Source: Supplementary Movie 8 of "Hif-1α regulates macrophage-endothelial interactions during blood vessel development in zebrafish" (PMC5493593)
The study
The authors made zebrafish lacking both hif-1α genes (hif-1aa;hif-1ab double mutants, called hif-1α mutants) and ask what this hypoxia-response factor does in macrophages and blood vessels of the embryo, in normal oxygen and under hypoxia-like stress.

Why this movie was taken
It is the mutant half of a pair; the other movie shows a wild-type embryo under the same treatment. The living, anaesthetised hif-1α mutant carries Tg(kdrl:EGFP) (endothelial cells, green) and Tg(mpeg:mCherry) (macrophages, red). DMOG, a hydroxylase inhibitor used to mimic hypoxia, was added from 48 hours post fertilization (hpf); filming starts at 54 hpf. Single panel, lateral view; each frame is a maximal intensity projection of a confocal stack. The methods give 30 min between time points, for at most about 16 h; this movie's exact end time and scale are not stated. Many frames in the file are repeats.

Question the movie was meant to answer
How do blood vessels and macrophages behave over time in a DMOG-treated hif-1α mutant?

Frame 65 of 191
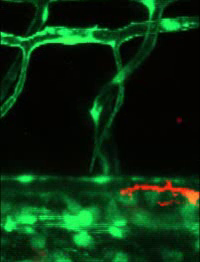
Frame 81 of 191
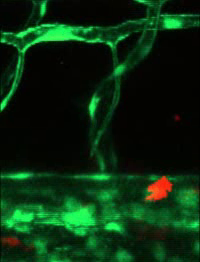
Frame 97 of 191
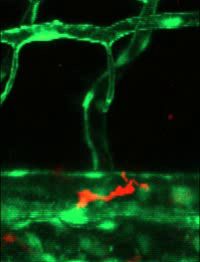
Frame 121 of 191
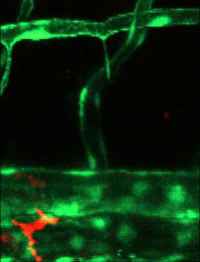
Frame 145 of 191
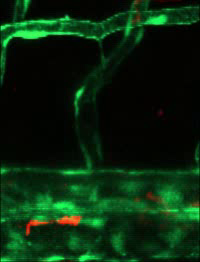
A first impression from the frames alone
A motile macrophage is close to the failing vessel base at the moment of loss, then moves away. Frames: the bright mpeg:mCherry cell lies well to one side of the base at frame 91. By frame 97, in the same step as the loss of the vessel's lower half, it has stretched along the aorta to lie under the lost base, with a fine process at the aortic roof. It then moves along and ventrally (107-121) and never visibly climbs to the free end. The mutant defect, if real, would therefore not be a lack of nearby macrophages or of motility. It could be a failure to sense the break, to cross the aortic wall, or to stay. Inference: Hif-1α may be needed for homing or retention at vessels rather than for movement. A macrophage confined inside the aorta, or at another depth, would look the same. The coarse interval also leaves open that it contributed to the loss.

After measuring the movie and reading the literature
Macrophage passes near already-broken vessel without touching it
In one mutant fish, a mobile immune cell crawled past the foot of one blood vessel marked as broken hours earlier, was never seen touching its broken end, and came no closer than it came to much of the rest of the aorta.

This report rests on one vessel and one macrophage pass in one hif-1α mutant embryo. Depth, faster sampling and a second mutant break were not available, so no cause can be tested.

The first reader saw a bright macrophage near the base of an intersegmental vessel in the step when its lower half vanished. That encounter is there. The file holds 24 real time points. Between the twelfth and thirteenth, the macrophage's nearest edge moves from 46-50 µm to about 15 µm from the estimated base, while the vessel's free end recoils to about 44 µm above the aorta. Red signal then lies further along and deeper, and at none of the three time points measured after the loss does it touch the free end.

Three corrections follow. The vessel was probably not breaking then: the authors mark its rupture from 2.5 h, about 3.5 h earlier. My own measure of the gap supports this only loosely, because the tip returns close to the aorta at one intermediate time point (tp8), which is also when the macrophage first came within 24-31 µm. Second, that earlier approach was followed by withdrawal. Third, the fine process at the aortic roof was well to one side of the base.

Was the base special? I measured the closest approach for 128 positions along the aortic roof. Between 51% and 66% were approached at least as closely, and the base had macrophage signal within 20 µm at 2 of 24 time points, against an average of 3.4. The pass is what a macrophage wandering along the aorta would give. The same result would also be expected from a cell that cannot sense the break, so it does not decide between the two.

In the single wild-type companion movie, red cells lie on the broken vessel at both of two breaks, for about four and five time points; the first closes and the second stays open. That contrast is by eye. The idea that the macrophage removed the vessel is unlikely, since in the paper ablating macrophages in mutants left rupture number unchanged (Fig. 4o).

The paper already says that mutant macrophages remain by the aorta and do not interact with the broken ends, citing this movie, and a morphant shows a similar arrangement. Only the track of the near-pass, at about 6 h and between the panels of Fig. 7c, is left as new. It shows that this one mutant macrophage could move, and whether Hif-1α acts on homing or retention remains untested.

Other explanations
1) Failed homing, crossing or retention through loss of Hif-1α (about 0.2). Untested: needs timed breaks in both genotypes with depth. For: 1 mutant pass without contact, versus red signal on the vessel at 2 of 2 breaks in 1 WT movie. Against: n=1; chance test shows no attraction to the base to begin with (though failed homing predicts that too); free end 47 µm from the cell at tp12; whole-animal mutant.

2) The macrophage helped remove the vessel (about 0.05). For: same 30-min step; tp8 coincidence above. Against: authors' earlier rupture mark; shortening continued as the signal left; and in the paper, ablating macrophages in mutants did not change rupture number (Fig. 4o, NS, n=10). Contact between frames is not excluded.

3) Cell within the aorta or at another depth (about 0.3, overlapping the others). Edge width 1.8-2.0 px versus 2.4-3.2 px for dim red objects suggests it is not deep, but chroma subsampling and brightness limit this test; luminal crawling is not excluded.

4) Drift, focus or repeated frames (under 0.05). Drift is tracked with roof correlation 0.88-0.98, though single steps reach 8 px.

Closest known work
PMC5493593 (source; opened) is nearest. Same: macrophages retained by the aorta, no contact with the broken end, vessel regresses. Left as new: only the distance track of one motile macrophage passing about 15 µm from one base.

PMC6028026 (opened, passages): macrophages associate with zebrafish vessels after laser ablation and during regression. Differs: injury model; no hif-1α mutant in the passages read.

PMC8396560 (review; opened, passages): HIF-1α affects macrophage migration via S1P. Differs: not vessel breaks in fish.

Liu et al. (brain vessel rupture repair by macrophages): known only from the source Discussion; search failed to find it; not opened.

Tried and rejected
First macrophage mask returned nothing through a coding error; fixed in a check. Automatic vessel tracing jumped to the far-side vessel; tips then hand-seeded. Red-spot drift tracking failed at tp14. My first chance argument, column occupancy without drift correction, was weak and is replaced by the roof-position test. WT automatic red masks missed macrophages over green vessel, then picked up the arrowheads drawn in the movie when loosened; WT contact is therefore by eye, without distances. Search on AGM macrophage crawling gave nothing relevant.

